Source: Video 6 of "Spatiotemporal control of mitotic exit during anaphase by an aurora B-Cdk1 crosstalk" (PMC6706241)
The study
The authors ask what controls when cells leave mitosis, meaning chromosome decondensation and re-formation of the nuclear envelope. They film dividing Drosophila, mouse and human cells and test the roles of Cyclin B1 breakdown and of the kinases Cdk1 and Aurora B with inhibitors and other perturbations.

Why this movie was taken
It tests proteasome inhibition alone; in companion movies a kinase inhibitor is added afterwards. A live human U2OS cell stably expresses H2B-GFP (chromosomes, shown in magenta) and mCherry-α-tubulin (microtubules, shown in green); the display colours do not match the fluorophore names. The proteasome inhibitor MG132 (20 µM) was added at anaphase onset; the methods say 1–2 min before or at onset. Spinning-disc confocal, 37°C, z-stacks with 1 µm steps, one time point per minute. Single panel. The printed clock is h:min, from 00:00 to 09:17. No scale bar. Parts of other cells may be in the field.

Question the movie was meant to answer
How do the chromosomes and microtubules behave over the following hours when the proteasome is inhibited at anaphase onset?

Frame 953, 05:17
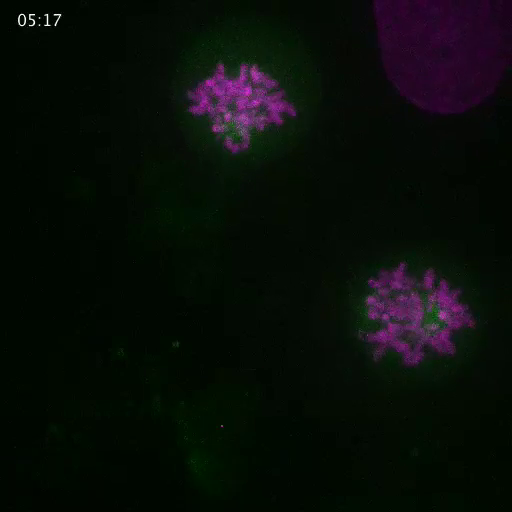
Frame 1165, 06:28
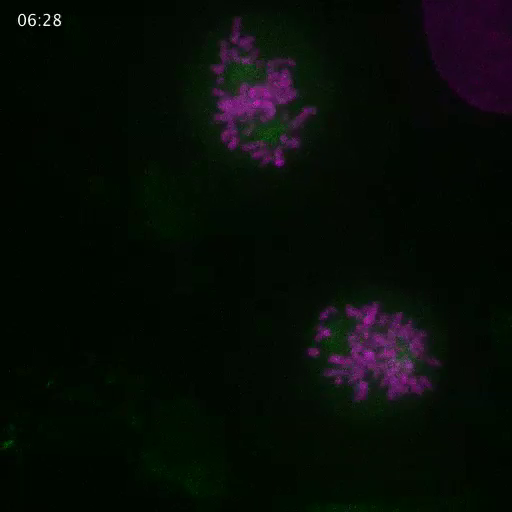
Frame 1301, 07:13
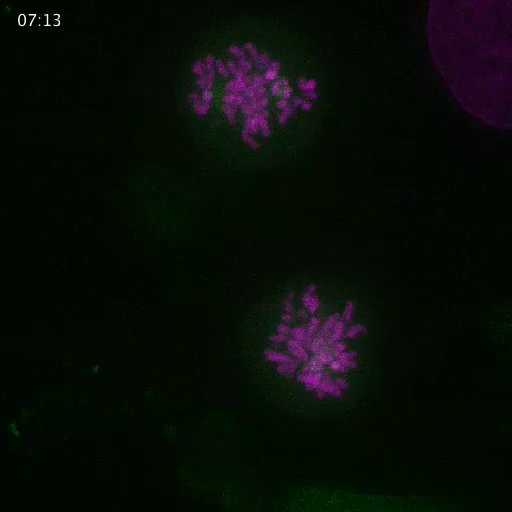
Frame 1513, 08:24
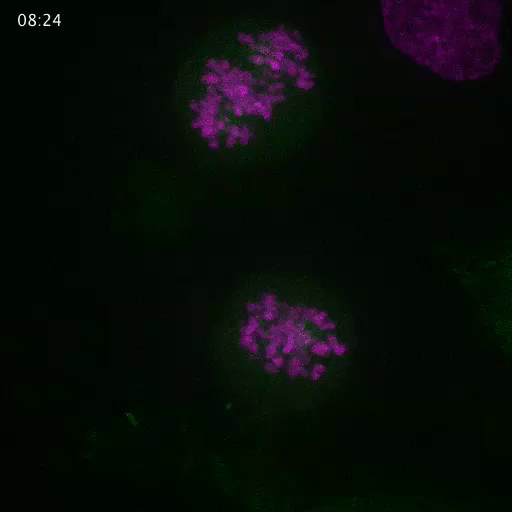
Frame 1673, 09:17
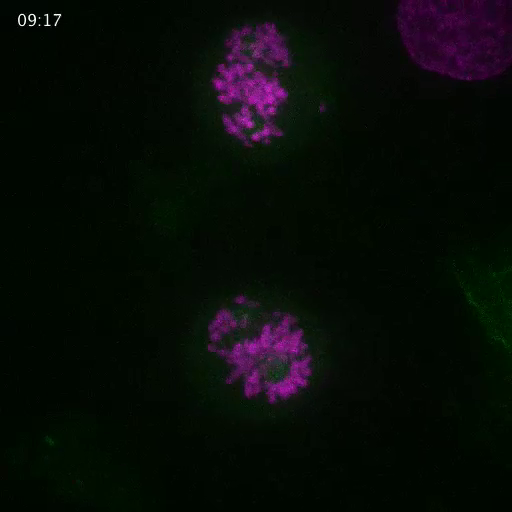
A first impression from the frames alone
The spindle changes from rocking to more than two full turns in one direction. Frames: belt and polar groups turn together at about 5 degrees per minute from 06:28 to about 08:54, while the body stays nearly still. The sister turns more slowly and in the opposite sense for part of this time. Inference: persistent turning needs a sustained bias, such as asymmetric cortical dynein, chiral cortical flow or rolling of a weakly attached round cell. The switch may follow loss of adhesion cues that normally orient spindles. Not explained by the background.

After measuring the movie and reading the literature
A stalled spindle turns steadily one way
In one of two daughter cells held in mitosis by a drug, the spindle turned in one direction for nearly three hours, about two and a half full turns, while the round cell outline hardly moved; full spindle rotations during long mitotic arrest were already reported, and the cause here is untested.

The cause of this rotation cannot be tested here: there is no cortical marker, no perturbation and no 3D data, and the one usable check on whether the cytoplasm moves was inconclusive. What can be settled is the motion.

When the proteasome is blocked at anaphase onset, both daughters of this U2OS cell stay in mitosis and build new spindles. From about 06:30 one spindle, 1 of 2 here, stops wandering and turns steadily. Chromosome texture, tubulin, the long axis of the chromosome mass and the line between the poles all turn counter-clockwise on the display for about 165 min: 835-965 degrees, 2.3-2.7 turns, 5-6 degrees per minute. All sixteen 10-min blocks are positive. Inner chromosome radii give lower totals, down to 610 degrees. The turning slows but lasts to the final frame.

The outline stays round and nearly in place, and a remnant outside keeps one bearing, so the image is not turning. A synthetic rotation was recovered exactly. Steady projected pole separation argues against rolling until about index 510, after which the spindle tilts. The sister, under the same drug, turns the other way at only 1 degree per minute. It may have had an earlier clockwise bout, visible in strips, but the estimates disagree.

Two small chromosome pieces near the cortex drift in the spindle's sense, the better-followed one more slowly than the spindle. Moving cytoplasm, microtubule attachment or spinning of the whole featureless cell would each fit.

No sustained turning was seen in any of four companion movies; in total it occurs in 1 of 6 measured U2OS daughters, some of them filmed only briefly or tracked poorly. One video 10 daughter has a fast bout of about 250 degrees. The Drosophila movies were only viewed.

The source passages and Figure 4 do not describe or plot turning; the stills end at 06:00. The nearest opened paper, PMC3149067, reports spindle rotation, including full rotations, in human cells whose chromosomes scatter in long metaphase arrest, MG132 included. GAK depletion gives plates turning about all axes, and interphase Caco-2 contents swirl one way.

What remains is one measured, unusually persistent, one-way example in a post-anaphase daughter. Committed view: a new case of a known late-arrest behaviour, mechanism unknown. A cortical marker with 3D pole tracking, over many cells, would tell internal swirl from spinning of the whole cell.

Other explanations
1. Whole round cell spinning about the vertical axis on weak adhesion (about 0.25). For: near-cortical pieces co-rotate; a round outline would hide spinning; slight texture bias in the spindle's sense at r 50-66 px (z 2.0-2.9 at 2-min lag, fading at longer lags), absent in the sister. Against: texture peak at about 0-1 deg/min, but faint texture may be frozen by compression; the better-followed piece lagged the spindle. Not excluded.
2. Rolling about an in-plane axis (about 0.03). Against: projected pole separation about 65-70 px from index 390 to about 505 through several half turns, and no net travel. Late tilt after about index 510 is present.
3. Back-and-forth tilt projected as rotation (<0.02). Against: monotonic diagonals over two turns in both channels.
4. Stage or display rotation, splicing, aliasing (<0.01). Against: fixed exterior, sister turning the other way, 1-min sampling, no frame jump in the window.
5. Fixed molecular chirality as the driver (about 0.05). Against: the two sisters turn in opposite senses in the same field. Sustained n = 1, so weakly tested.
6. Astral dynein against actomyosin flow as the driver: cannot tell.

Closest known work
PMC3149067 (opened by passages), the nearest: extended metaphase arrest, including MG132 20 uM, gives chromosome scattering then spindle rotation within the cell; 5 of 6 cells with clear rotation rotated before extra poles appeared; 'full rotations observed in scattered cells' against 'mild spindle rocking' in 35% of cells that kept a plate. Same: long arrest in human cells, scattered chromosomes, full rotations. Left as new: post-anaphase daughters, a rate, and about 2.5 turns in one sense, in one cell.

PMC6599018 (opened by passages): GAK depletion, slow drifting with plates turning around all axes in 3D. Differs: gene depletion, not one-way.

PMC12387757 (opened by passages): isolated Caco-2 nucleus and cytoplasm rotate clockwise, about 50 deg/h, driven by dorsal actomyosin. Differs: interphase, spread, fixed sense, about six times slower.

PMC4191959 (abstract only): F-actin ring round the spindle in MG132-arrested HeLa. PMC6597755 (abstract only): MARK2 on retraction fibres and spindle off-centring. Neither abstract reports sustained rotation.

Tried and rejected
Tubulin texture near the cortex, to separate whole-cell spinning from internal rotation: peak near zero in both daughters, small shoulder in the spindle's sense only in the upper one, not significant at lags of 4-5 min; not usable either way. Unmasked rim tubulin gave 617-674 deg, discarded as contaminated by spindle and chromosomes. Outline ellipse angle too noisy at aspect 1.06. Video 8 net angles include track jumps and are not relied on. Sister's early bout disagrees between lags and radii (-231 to +8 deg), so not claimed as a measured amount. Block resampling is descriptive only. First frame-difference check ran out of memory, rerun in a check: largest step at frame 208, a field shift; none in the window.

